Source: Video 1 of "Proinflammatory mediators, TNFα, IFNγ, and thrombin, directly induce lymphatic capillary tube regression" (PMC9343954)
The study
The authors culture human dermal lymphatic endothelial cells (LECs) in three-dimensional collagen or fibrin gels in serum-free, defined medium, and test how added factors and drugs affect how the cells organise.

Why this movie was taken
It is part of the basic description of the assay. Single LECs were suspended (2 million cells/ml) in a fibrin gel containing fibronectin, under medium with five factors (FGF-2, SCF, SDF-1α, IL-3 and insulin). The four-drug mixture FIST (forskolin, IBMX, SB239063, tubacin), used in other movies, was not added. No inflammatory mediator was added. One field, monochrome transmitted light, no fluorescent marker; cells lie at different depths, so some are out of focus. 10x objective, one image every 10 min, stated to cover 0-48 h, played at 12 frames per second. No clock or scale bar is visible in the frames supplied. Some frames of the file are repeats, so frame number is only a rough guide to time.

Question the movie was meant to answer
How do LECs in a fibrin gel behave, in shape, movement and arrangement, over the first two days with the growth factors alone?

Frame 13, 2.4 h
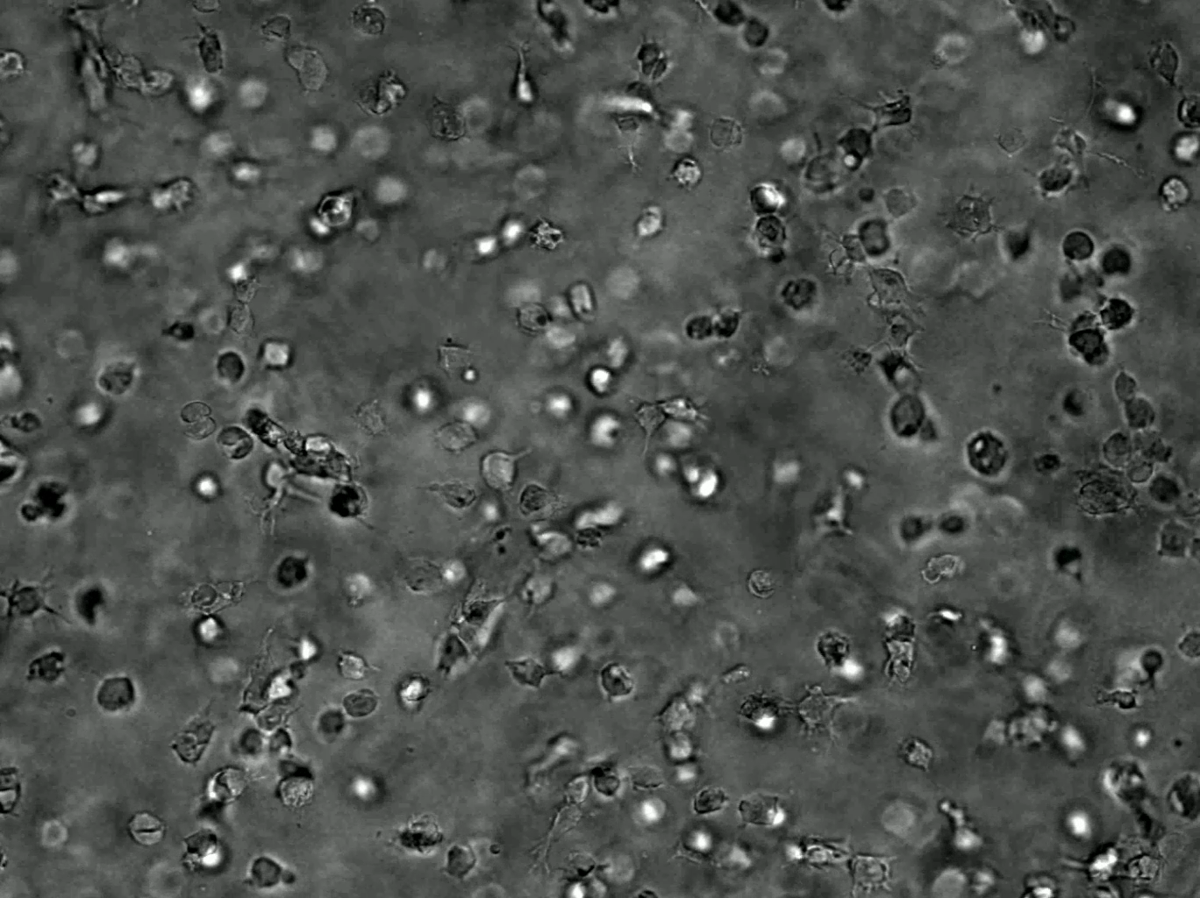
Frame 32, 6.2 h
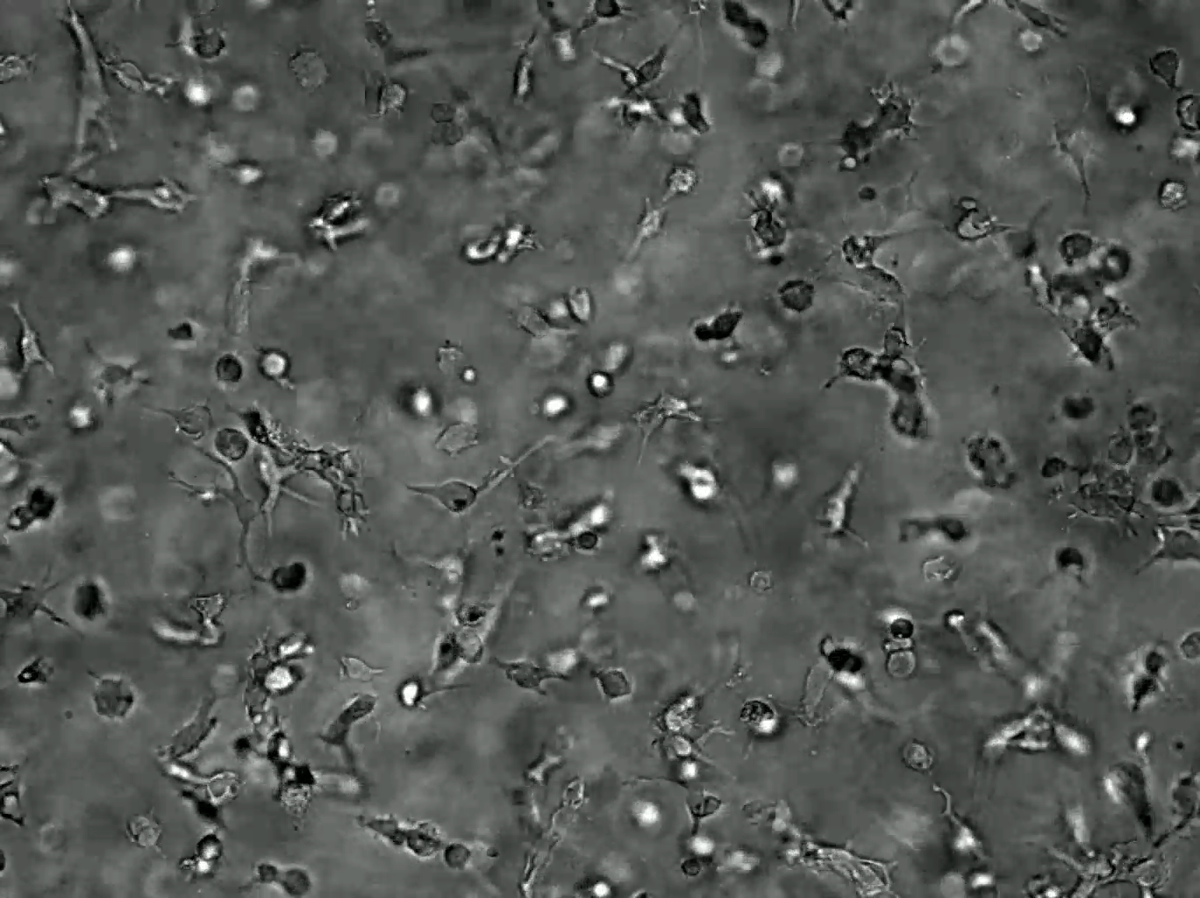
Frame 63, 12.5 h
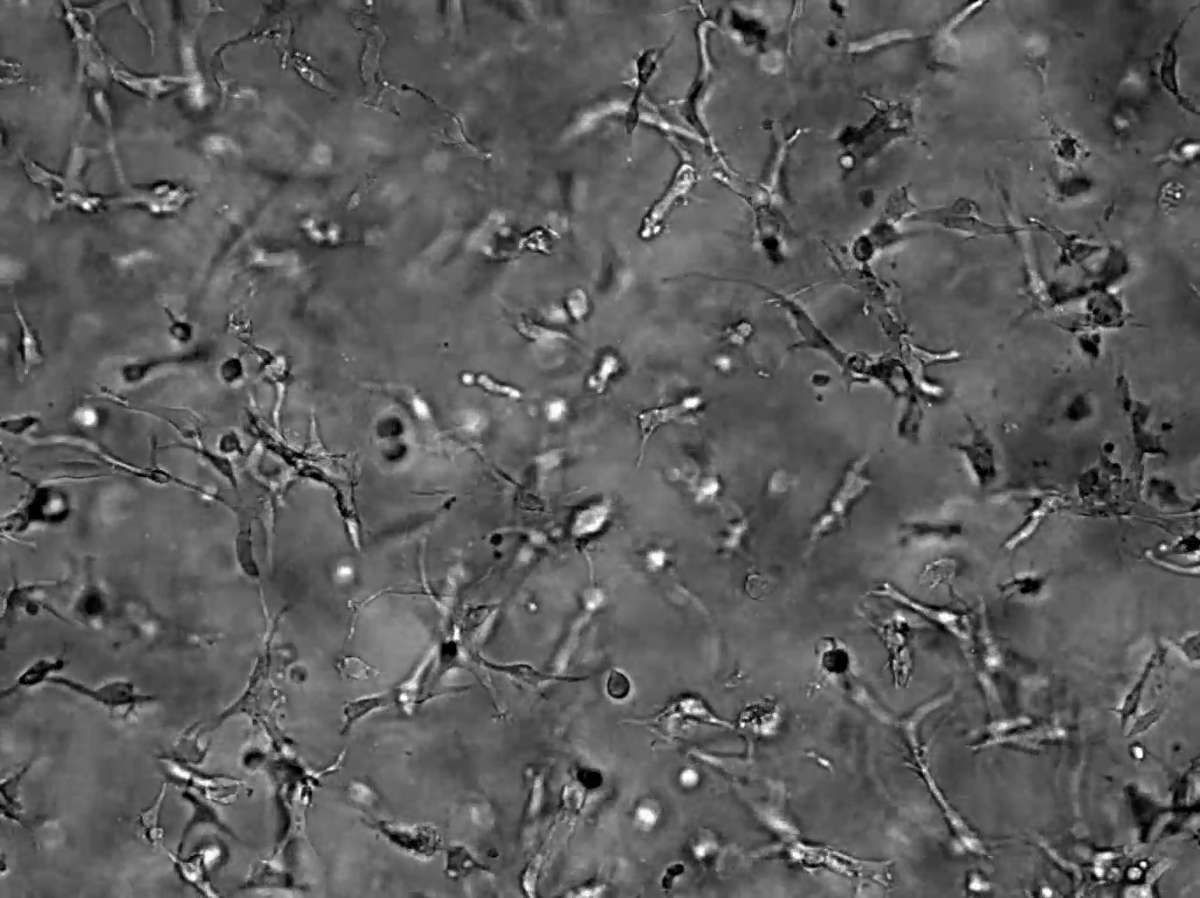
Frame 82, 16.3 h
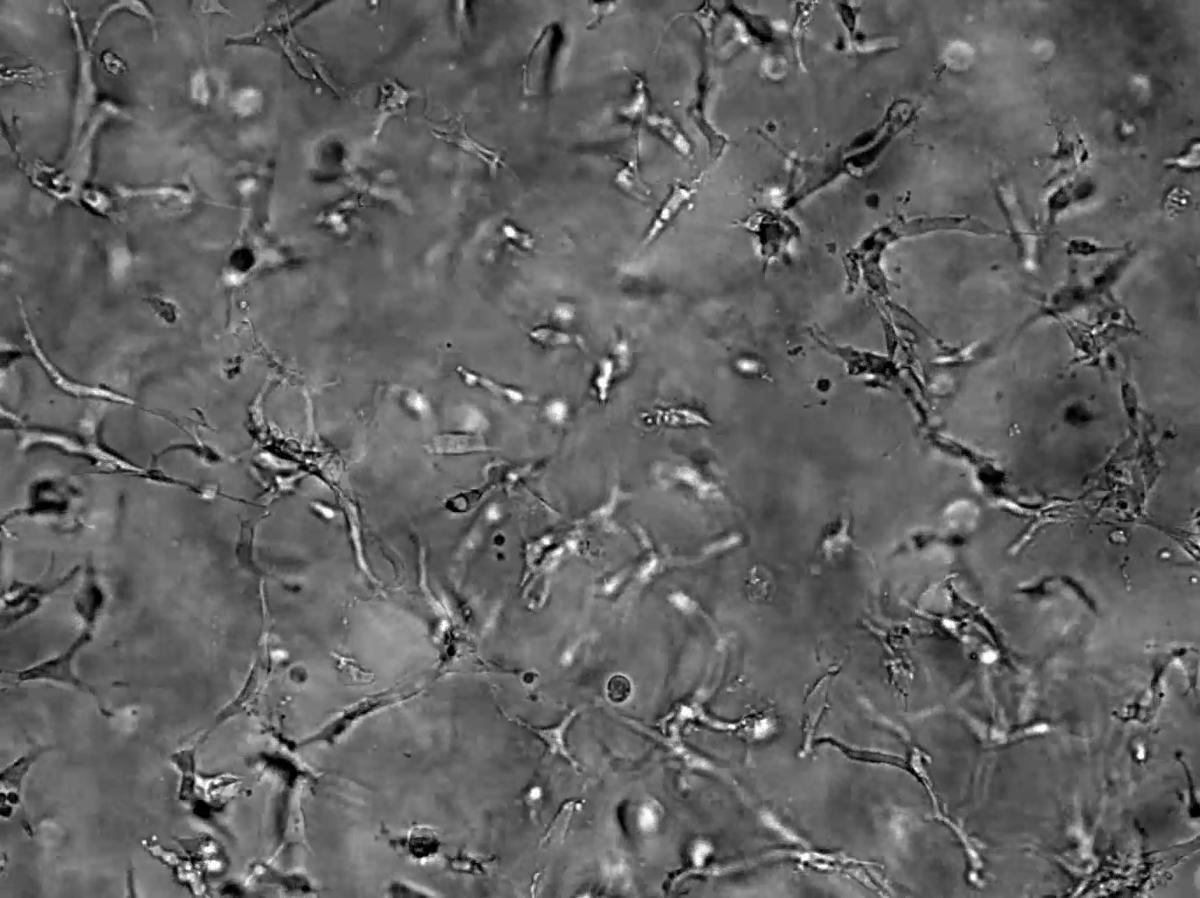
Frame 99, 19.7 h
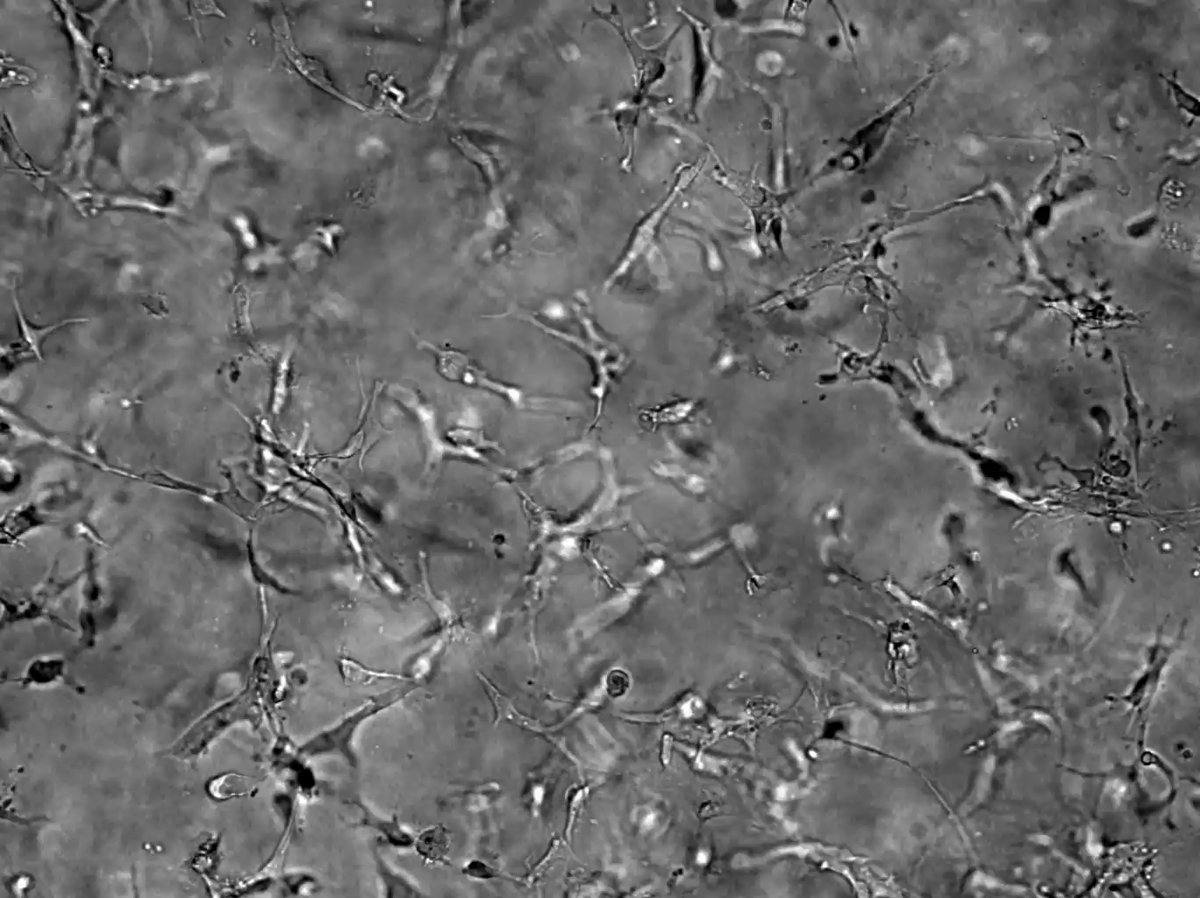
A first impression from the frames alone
A dark, rounded cell becomes a tight doublet between 12.3 and 12.5 h: a candidate cell division. Frames: at 12.3 h one compact dark round body lies beside the hub. At 12.5 h two smaller dark bodies sit stacked at almost the same place, and by 13.7 h neither is recognisable as a round body there. Established knowledge: mitotic endothelial cells round up, cleave and respread, and FGF-2 and insulin can support endothelial proliferation. Inference: this fits cytokinesis better than slow migration. The notes explain rounding only as late response, retraction or death, and never consider division. If some rounded cells are mitotic, division may itself break or branch cords. Moderately confident, because the body is slightly out of focus and image spacing is coarse. Apoptotic splitting or two overlapping cells remain possible.

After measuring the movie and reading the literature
Lymphatic vessel cells divide in the fibrin gel
In one film of human lymphatic vessel cells in a fibrin gel with growth factors alone, three cells clearly, and two more probably, round up and split in two, the clearest at about 12 hours with the halves pulling apart on a thin bridge, which is what ordinary cell division looks like.

Limits first. There is no nuclear label, only one movie without FIST exists, and the search was not equal across movies. The claim kept is narrow: in this one movie, 3 cells clearly and 2 probably divide.

At the flagged spot there is at first only dim, elongated, out-of-focus material. In one image a compact round body with a halo appears; in the next distinct image it is two bodies; in the next, two flattened bodies have moved apart joined by a single thin bridge. Their areas sum to about the parent's (817 against 776 px2), they lie either side of its centre, and they separate from about 25 to 57 px. Drift is negligible and these are distinct images. A cell drifting in from another depth, or a dying cell breaking up, would not be expected to give this order, and no debris remains. Against a clean reading, the halves are unequal, they merge at a looser cut, and they are soon lost from focus.

Two further clear sequences lie at frames 125-134 and 104-107, and two probable ones at frames 79-83 and 96-103. The bridge was seen only in the flagged event. All lie roughly between 12 and 27 h, but the search favours dark, isolated cells, so this is neither a rate nor a time window. Distinct images are on average 18 min apart, not 10. Other dark round bodies persist for many frames without splitting, so rounding alone is not mitosis.

I recognised no division in three FIST movies, but the detector missed one real event in the main movie, its recovery in those movies is unknown, and its better version was not run there. I do not claim that FIST blocks division. The idea that division breaks or branches cords is not supported by the flagged event: the cell divides in open gel and the neighbouring hub persists. What makes the cells divide is untested.

The paper describes this movie only as cord-like assembly that later disassembles; I found no report of division in the passages, Figure 1 or the supplement text. FGF2-driven LEC proliferation (PMC3391274) and filmed endothelial division with rounding, furrow and bridge (PMC4610218) are known. What is left is a small caution for this assay: some cells divide, so rounded shapes should not be read only as regression. A nuclear label or EdU, with and without FIST, would test the rest.

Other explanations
1. Two cells overlapping or one arriving from another depth (about 2%). For: many depths are projected together and the halves are unequal. Against: no second round body in frames 56-61, conserved summed area, symmetric placement, joining bridge, similar order at two other sites.
2. Apoptotic splitting or fragmentation (about 2%). For: dark round bodies that persist without dividing occur in this movie, for example near (235,260), frames 74-95, and the daughters are not followed to show survival. Against: exactly two bodies, which flatten rather than bleb, and no debris left.
3. One rounding and respreading migrating cell with two lobes (about 1%). Against: the bodies separate by 57 px with clear gel between them except for the bridge.
4. Video artefact from drift, repeats or compression (under 1%). Against: surrounding structures keep their places and frames 61, 63 and 64 are distinct.

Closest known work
Nearest opened: PMC3391274 (passages): FGF2 potently promotes LEC proliferation through FGFR1. Same: LECs and FGF2. Different: mouse embryonic cells and proliferation assays in the passages read. PMC4610218 (passages): endothelial tip-cell divisions filmed in zebrafish (n=15 vessels) with rounding, furrow and thin bridge; tube architecture is accommodated without disrupting the network. Same: the sequence. Different: blood endothelium, in vivo, fluorescent. PMC3877341 (keyword passages): related defined-factor fibrin assay; the passages mention pericyte, not EC or LEC, proliferation. PMC4673462 (passages): live 3D EC networks; proliferation described for fibroblasts. PMC6050462 (abstract seen, not opened): bFGF and an MTT assay of LEC proliferation.
Left as new: only that division is directly visible in this particular human LEC fibrin assay, in 3 clear cases from one movie.

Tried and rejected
A doublet template ranked the known event first of the dark hits in the main movie; run on Videos 3, 2 and 10, none of the top 30, 30 and 18 hits was recognised as a division. Positive control: the real doublet pasted at 30 random places per movie scored 0.34-0.59, mostly above 0.45, against unspiked maxima of 0.27-0.34 (Videos 1, 2, 3). Limits that count against it: only the doublet image was pasted, not the round parent before it, which makes detection easier; in the main movie 23 of 30 copies reached the 0.48 score of the last hit displayed; the cut-off scores for Videos 2 and 3 were not printed, so recovery there is unknown; Video 10 had no spike test (its best natural hits scored 0.42-0.46); and the same first pass missed the real frame-106 division. A first spike-in script failed on a repeated frame. A single-round-body detector gave mostly persistent dark bodies and no rate. A Video 3 candidate at (72,538) was rejected because small dark round bodies persist and move within the cord. Bright-polarity candidates gave no convincing division.

